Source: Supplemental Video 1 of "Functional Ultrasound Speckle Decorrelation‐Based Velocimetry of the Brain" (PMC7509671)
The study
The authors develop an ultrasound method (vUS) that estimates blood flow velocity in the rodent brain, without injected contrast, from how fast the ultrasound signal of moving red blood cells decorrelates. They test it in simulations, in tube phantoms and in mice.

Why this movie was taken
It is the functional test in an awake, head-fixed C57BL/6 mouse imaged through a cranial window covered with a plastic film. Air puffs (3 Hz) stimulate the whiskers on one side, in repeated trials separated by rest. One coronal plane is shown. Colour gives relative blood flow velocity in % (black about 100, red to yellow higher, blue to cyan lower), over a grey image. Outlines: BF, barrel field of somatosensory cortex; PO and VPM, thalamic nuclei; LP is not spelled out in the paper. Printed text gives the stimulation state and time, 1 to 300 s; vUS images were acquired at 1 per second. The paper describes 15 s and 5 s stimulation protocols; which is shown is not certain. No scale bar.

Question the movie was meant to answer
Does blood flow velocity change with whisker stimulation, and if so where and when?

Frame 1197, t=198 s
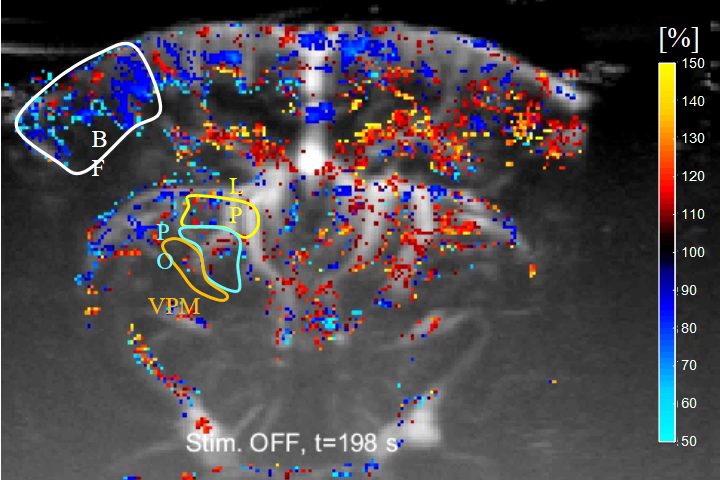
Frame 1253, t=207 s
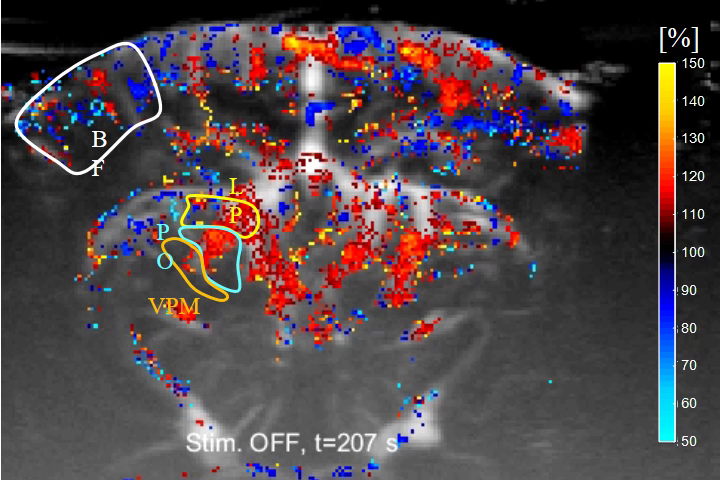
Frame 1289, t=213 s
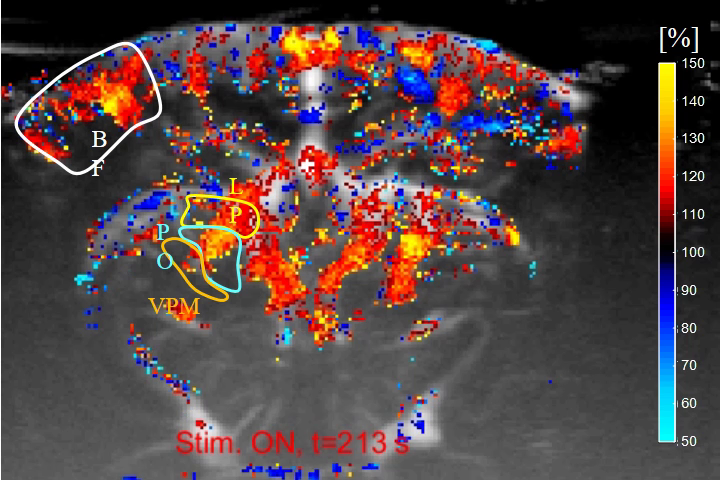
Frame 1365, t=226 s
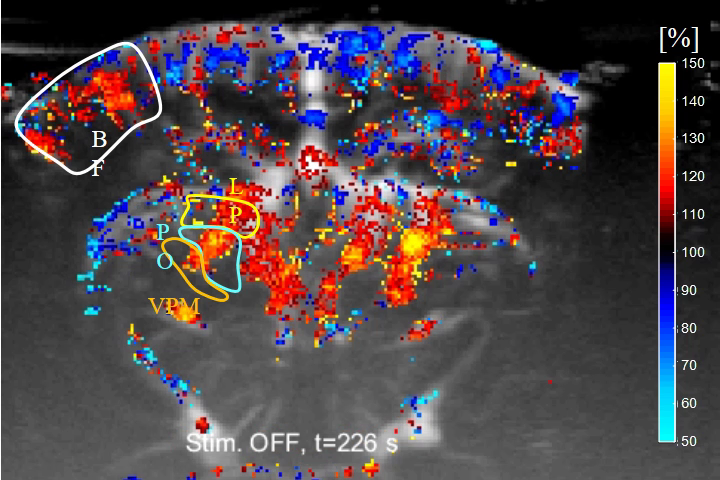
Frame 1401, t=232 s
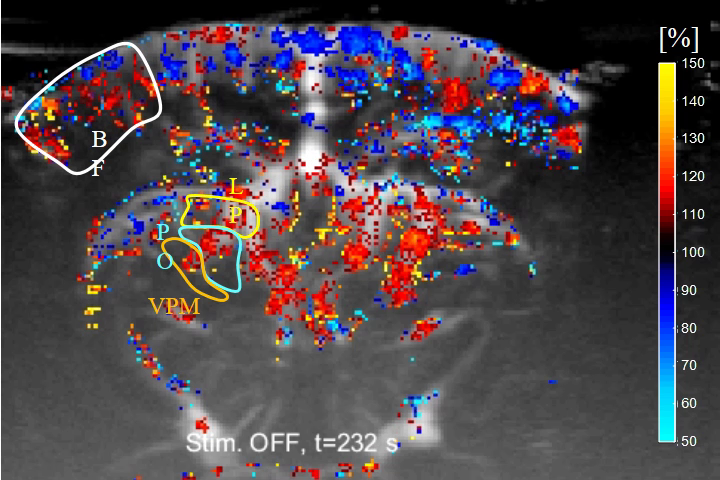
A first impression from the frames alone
A near-mirror-image thalamic focus outside the outlined pathway exceeds PO's response in the fifth bout. Seen: around 204-207 s, before the puffs at 211 s, both thalami speed up. By 213-226 s a compact focus at about PO's height and distance from the midline, on the other side, reaches the top of the scale and is still fast at 232 s. Earlier bouts show weaker acceleration near there. A simple crossed whisker response does not predict a focus on this side that is stronger than PO. Inference: it may be a bilateral PO/LP state signal (whisking, arousal), spontaneous whisking on both sides, or two symmetric large vessels fed by the same arteries.

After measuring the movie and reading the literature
One two-sided thalamic surge preceded a whisker trial
In one of six whisker-puff trials in one mouse, blood in large vessels on both sides of the thalamus sped up about five seconds before the puffs began, most strongly on the side the whiskers should not drive; the cause was not recorded.

Air puffs to one set of whiskers should speed blood mainly in the opposite barrel cortex and its thalamic partners. In five of six trials PO leads its mirror position (119-125% against 105-111%, matched discs). In trial five the order reverses: 129% in the exact mirror disc against 126% in PO, and 143% against 133% at the smoothed peaks. The peak is within about 5 px of PO's mirror image, and the sign holds at five region sizes. The observation is confirmed, once in one recording.

The cause was not recorded: no face, body or heart data accompany the movie, and raw ultrasound to test motion bias is unavailable. Timing, however, is visible. The rise began 5-6 s before the puffs and stood at 130% when they started. Smoothing of about 2 s cannot explain that, and the mirror focus shows no comparable lead in the other five trials. Puffs therefore did not start it.

Nor is it a spot in one nucleus. A fan of large vessels on both sides rises, with midline dorsal cortex, while hippocampal rims and mirror barrel field hardly change. The hottest place is a bend in a bright vessel. The paper likewise calls its PO signal a vessel passing through PO and VPM.

Rest periods give mixed support. The medial vessels of the two sides stay coupled (0.70 within periods; 0.57 without the strongest period), unlike control pairs. But PO and its mirror are coupled only weakly (0.45 within periods, 0.23 without the strongest), and PO joined only one of five focus peaks between bouts. The unoutlined side can thus rise alone, and homologous PO coupling is not established.

Movement or arousal is my preferred driver (about 0.6), by analogy: retrosplenial cortex and dorsal thalamus rise bilaterally in running rats, and movement drives symmetric blood signals in awake mice. Against it, hippocampus is flat and cortex does not lead. Motion bias, anticipation (PO also led in trial three) and a PO-specific state signal remain possible.

The source text read does not mention the opposite thalamus. Figure 4e stops after trial four; Figure 4d shows only weak opposite pixels. Figure S6a1, another recording, draws bilateral thalamic correlation without comment. What remains new is one right-heavier surge overlapping one whisker trial: a caution that single awake trials can be dominated by signals not started by the stimulus, and an instance of a known kind.

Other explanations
Probabilities are for the cause of the bout-5 event; movement or arousal acting generally 0.6, remainder 0.05 unassigned.
1) Neural state signal specific to PO/LP on both sides (whisking, arousal), 0.12. For: mirror position; POm and LP firing follows whisking and arousal. Against: medial and lower vessels outside PO rise too; PO and mirror are only weakly coupled at rest (0.23-0.45). Test needed: face video, small-vessel signal; cannot be run.
2) Motion or clutter biasing decorrelation speed, 0.10. For: Methods replace strong-motion time points, so motion occurred. Against: smooth roughly 30 s course confined to some vessels, lateral structures unchanged. The grey image is a fixed background, so motion cannot be measured.
3) Anticipation of regular puffs, 0.06. For: a barrel signal 2 s early is reported with regular puffs; PO also led in bout 3 (+14.5 in the last 2 s), as did midline cortex slightly (+5.4). Against: no comparable lead of the focus in the other five bouts; barrel field leads less than thalamus.
4) Ipsilateral whisker response, including a POm-POm loop, 0.05. Against: most of the rise preceded puffs and mirror barrel field stayed at 100.5% in bout 5. It may explain part of the smaller +5 to +11% mirror-disc rise in the other five bouts.
5) Systemic pressure alone, 0.02: the change is not global.
The vessel account (symmetric large vessels fed together) is compatible with all of these; the medial pair supports it more than the PO pair.

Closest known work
NEAREST: PMC7713412 (opened, passages): functional ultrasound in running rats; retrosplenial cortex, dorsal thalamus and hippocampus rise bilaterally. Same: midline cortex with both thalami. Differs: rats, freely running, blood volume; hippocampus strong there and flat here; ordered delays there, none resolved here. Left as new: one velocity-level, right-heavier event overlapping one whisker trial in a mouse.
PMC8802326 (opened, passages): review; movement and arousal drive bilaterally symmetric haemodynamics that can exceed evoked ones.
PMC11717365 (opened, passages): awake mouse fMRI with air puffs; ipsilateral barrel cortex and thalamic nuclei also positive, puffs can start bilateral whisking, anticipatory barrel signal at 2 s. Differs: averages, no trial where the ipsilateral thalamus exceeds the contralateral described in what I read.
PMC12007538 (opened, passages): resting functional ultrasound in awake mice with inter-hemispheric thalamic connectivity and a thalamic network.
PMC8660016 (opened, passages): POm/LP spiking follows whisking and arousal without reafference.
PMC8573422 (opened, passages): ipsilateral whisker responses in POm of lightly anaesthetised rats via cortex.
PMC9010417 (opened, passages): locomotion adds roughly linearly to whisker-evoked cortical responses.
PMC13616189 (opened, passages): awake whisker ultrasound, no stimulus-locked ipsilateral S1 change; evoked microbubble flow varies with pupil.

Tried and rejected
Frozen or repeated data images: none. Smoothing as cause of early onset: too short. Saturation as cause of the asymmetry: it would hide the excess. ROI choice: sign holds at five radii with the exact mirror disc, though the excess shrinks from +8 on the peak-chosen disc to +3. Hemispheric shift: whole left and right thalamus equal, so the asymmetry is local. Retrosplenial-first running order: not found. My earlier statement that PO and its mirror form the same network at rest: weakened by leave-one-period-out (0.72 to 0.43; within-period 0.23-0.45) and withdrawn as a main support. The circular-shift p values of a check are not relied on, because the dependence on one rest period shows they overstate certainty. Single-pixel autocorrelation returned no numbers.

